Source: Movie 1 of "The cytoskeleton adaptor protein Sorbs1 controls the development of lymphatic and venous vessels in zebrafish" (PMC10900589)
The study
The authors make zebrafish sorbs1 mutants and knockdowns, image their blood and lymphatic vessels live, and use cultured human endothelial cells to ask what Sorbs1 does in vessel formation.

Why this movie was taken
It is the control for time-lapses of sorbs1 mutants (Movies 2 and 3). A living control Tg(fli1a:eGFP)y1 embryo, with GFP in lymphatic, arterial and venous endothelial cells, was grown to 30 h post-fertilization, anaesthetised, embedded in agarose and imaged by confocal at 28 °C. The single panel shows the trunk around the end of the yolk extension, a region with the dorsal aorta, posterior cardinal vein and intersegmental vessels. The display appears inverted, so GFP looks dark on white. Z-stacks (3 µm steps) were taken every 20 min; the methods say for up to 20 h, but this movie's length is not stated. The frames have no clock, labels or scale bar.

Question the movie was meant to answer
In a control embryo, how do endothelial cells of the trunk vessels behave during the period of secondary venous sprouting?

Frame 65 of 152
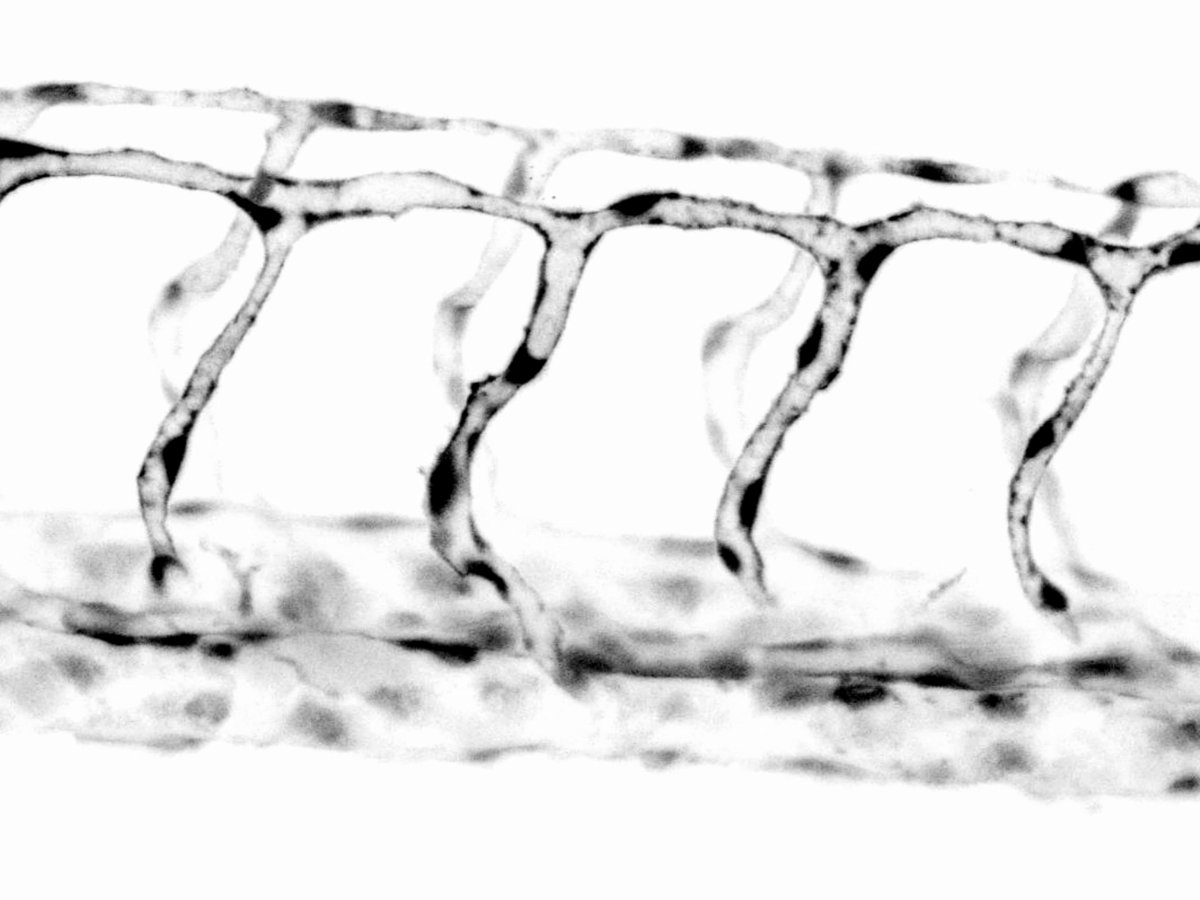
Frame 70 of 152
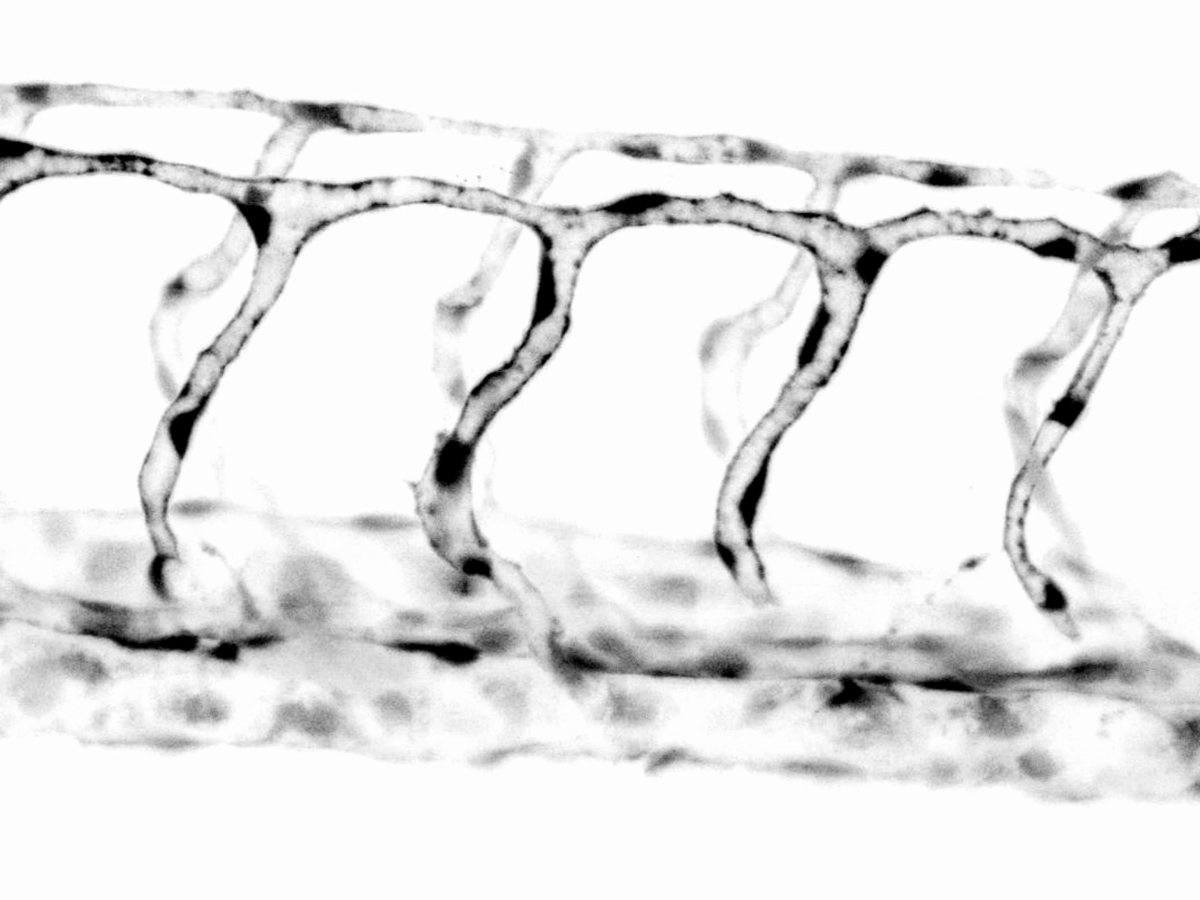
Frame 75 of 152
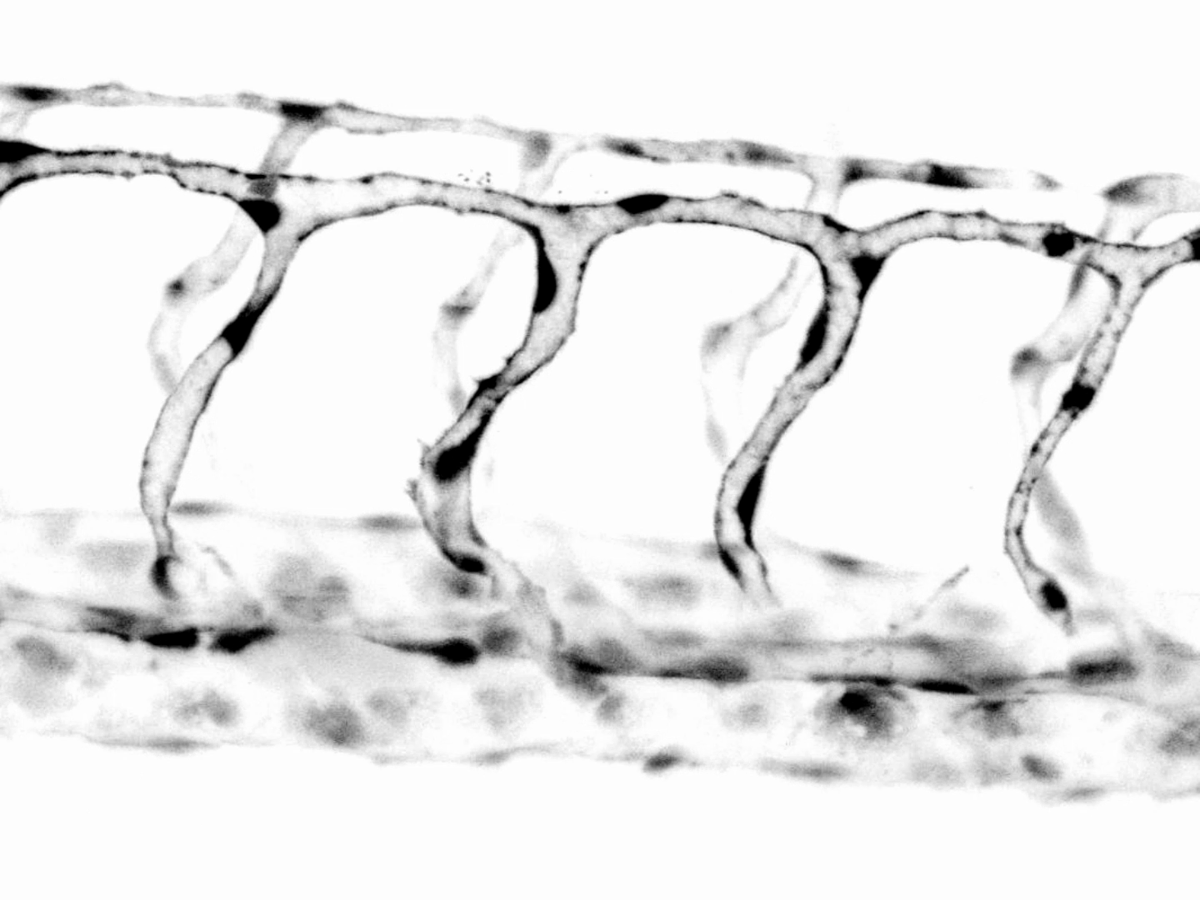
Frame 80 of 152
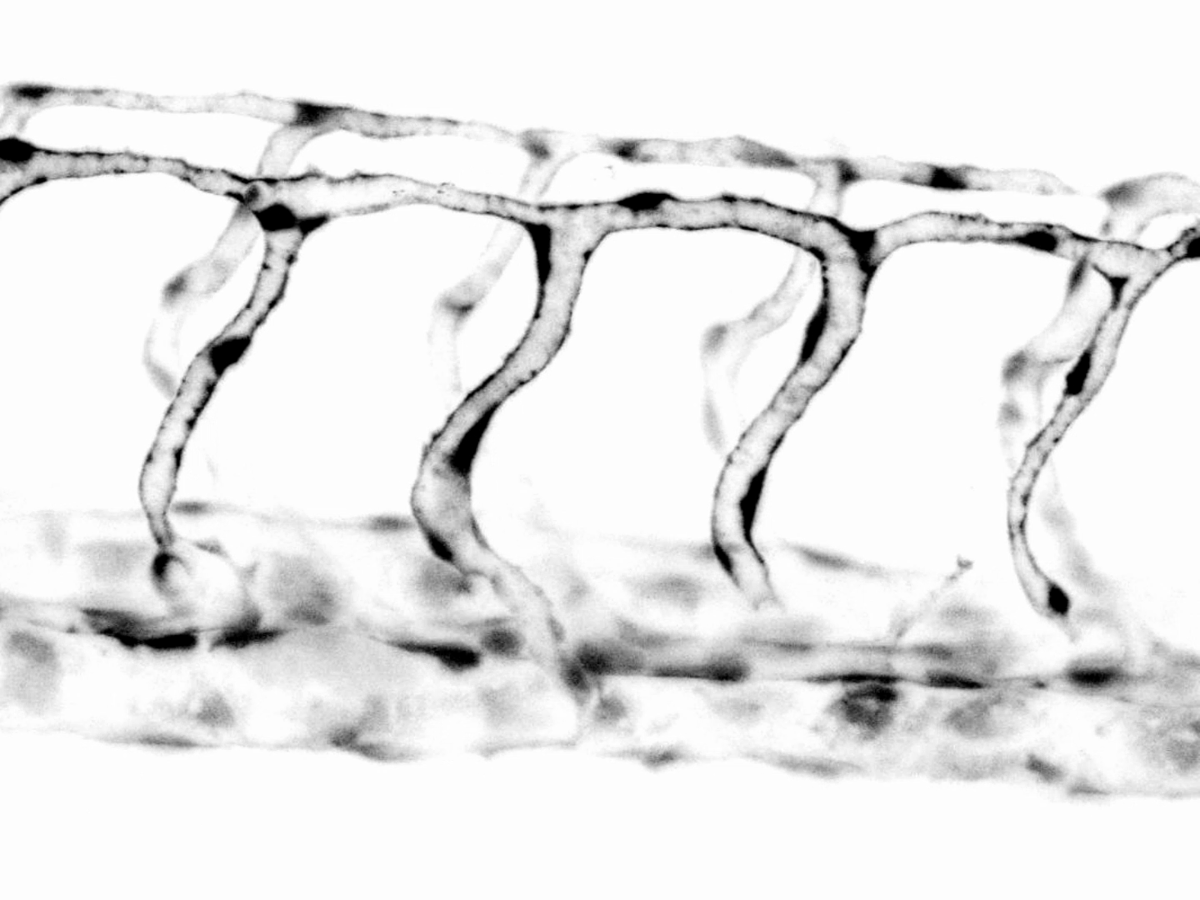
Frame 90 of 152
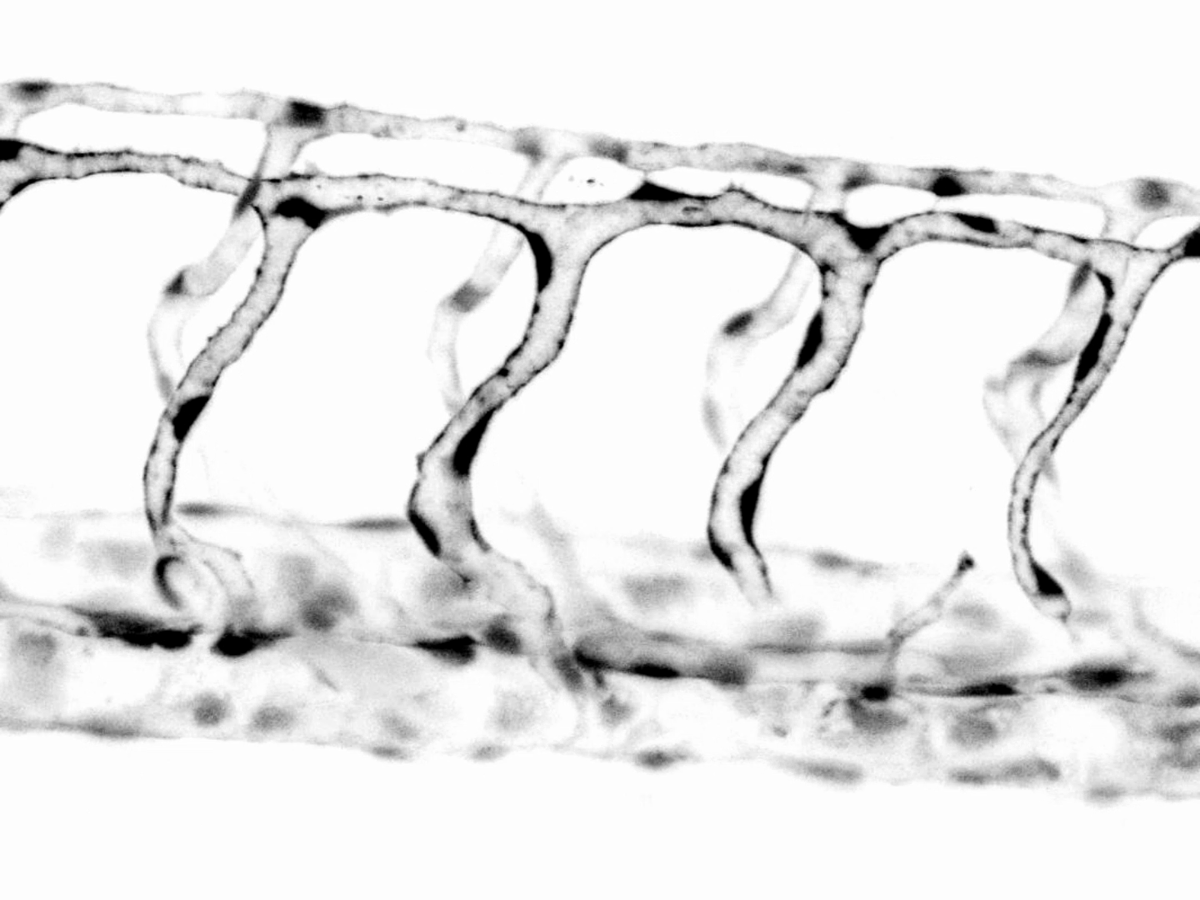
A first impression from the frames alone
One cell body shuttles repeatedly along a lumenised vessel, and lumen width changes with it. Seen: the cell body sits low at 60-65, climbs by 75, returns ventrally by 90-95, is high again at 100 and lies lower at 110-129. When it is high and nearly spans the tube (75, 100), the lumen below is smooth and swollen; when it drops or flattens, the lumen is narrower or a path past it reopens. Inference: the cell may act as a movable partial plug, pushed by pressure or itself gating pressure. Repeated reversal is not simple directed migration. Identity across steps of about 20 min is assumed.

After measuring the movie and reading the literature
Cell body moves back and forth in vessel
In one living zebrafish embryo, one of six cell bodies followed in small trunk vessels appeared to jump upward twice and drift back down twice while its vessel was being joined to a vein, but its position did not predict how wide the vessel was below it.

What could not be tested comes first: the movie has no nuclear, junction or flow label, so one-cell identity across 20-min gaps and the cause of movement are inferred. The test that could be run on the proposed lumen link, width against cell position, came out against it.

The vessel is the leftmost near-side intersegmental vessel of the control embryo, which Fig. 3A marks as receiving venous sprout 1. The file holds 21 distinct images, 13 of them in the flagged interval, registered within a pixel.

The back-and-forth is visible in 1 of 6 stalk cell bodies followed in four vessels. It creeps dorsally to frame 70, jumps 117 px to 75, slides back by 90-95, jumps 85 px at 100, and slides back by 126: roughly 30 and 20 um per jump. Those are the largest steps in the field. A second cell body, in vessel 2, reverses once by 29 px before climbing; the other four wobble slightly or move one way. At the second jump a further dark patch sits near the top of the stalk, which weakens the assumption of identity there.

The link to lumen width is not supported. Ventral tube width is unrelated to soma position or spanning (rho -0.06 and 0.34, n=14), also in fixed windows and step changes. Frames 75 and 95 look as the first reader says, and dorsal width does correlate, but with a shared time trend; at 105 and 120 the tube is wider above the cell. With 14 points a weak link cannot be excluded, and projection cannot tell a plug from a cell draped over the tube. In Movie 2, a blind vessel keeps its width with changing wall texture while its ventral cell body hardly moves.

The likely biology is ordinary. Cells of vessels fated to become veins move dorsally before and after connection (PMC6737902), and venous flow promotes upstream movement (PMC6294260). The sprout opens around the second jump, not the first. Two reversals and the speed are not explained by these reports; collapse or unsteady flow might move the soma within a stationary cell.

The paper's text, Fig. 3 and Supplemental Fig. 3 follow sprouts, not stalk cells. I found no printed two-cycle shuttle, but it is one cell in one embryo, and 0 of 2 mutant movies show it clearly.

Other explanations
1. Movable partial plug pushed by, or gating, pressure (first reader): about 10%. For: bulge below at 75; soma spans the projected tube at 75 and 95 (0.85-0.89), with a wide ventral third at both. Against: width does not follow position or spanning over n=14; the wider side flips at 105 and 120. In Movie 2 vessel 3 the ventral soma stays at y 541-550 (47-67) while the tube above is 38-47 px wide and its wall looks smooth or beaded by turns; that width trace is noisy. The decisive test, a flow tracer at 1-2 min, cannot be run here.
2. Passive displacement of the soma within a cell whose junctions stay put, by local collapse and refilling: about 20%. For: speed, narrowing above the soma at 75, second constriction at 100. No junction marker, so not separable from migration.
3. Different cells at successive heights: about 8%. For: 20-min gaps and the second dark patch at 100. Against: blob size is similar, junction body present throughout, and no spare stalk body in the other frames from 60.
4. Division: about 2%; no daughter pair stays in the stalk, whereas one seems to in Movie 3.
5. Drift, focus or splicing: excluded as the cause of movement (neighbouring vessels stay in place).

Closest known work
NEAREST OPENED: PMC6737902 (Geudens 2019; passages). Same: nuclei tracked in ISVs at this stage; primary-ISV cells move dorsally in future venous ISVs and stay or move slightly ventrally in future arterial ones, before and after sprout contact. Left as new: a single stalk cell body making two 20-30 um dorsal jumps, each followed by a ventral return, n=1 cell; not found in the passages read, whose movies and single tracks I did not see.
PMC6294260 (Weijts 2018; opened passages): venous flow after connection promotes upstream migration displacing arterial cells. Differs: net direction, no shuttling found.
PMC6119192 (opened passages): oscillating junction-based lamellipodia drive rearrangements in lumenless and perfused vessels; relative nuclear movement measured. Differs: junction-scale oscillation.
Abstracts only, not opened: PMC4401640, PMC4401649, PMC3795766 (rearrangement and lumen collapse in pruning), PMC4895482 (flow-induced endothelial polarity is dynamic and reversible).

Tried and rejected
Drift or spliced frames (rejected). First two automatic traces misrouted along a far-side vessel or hugged a wall; arc positions before 60 are unreliable and those widths were dropped. Only the overlay-checked vessel-1 trace from 60 was used for width. Widths in vessels 2 and 3 were discarded because the tracer locked on inner edges. Vessel 4's ventral width correlated with 'position' (rho -0.71) but its soma leaves the traced part after 95, so this is not a test. Wall beading as a distension index tracked nothing consistent. First Movie 2 width measure was contaminated by aorta background and replaced by a check. My statement in the first draft that exactly one body lies in the stalk throughout was withdrawn after a check. Searches for back-and-forth movement, nuclear displacement and transient collapse found no direct match; they cover open-access titles and abstracts only.

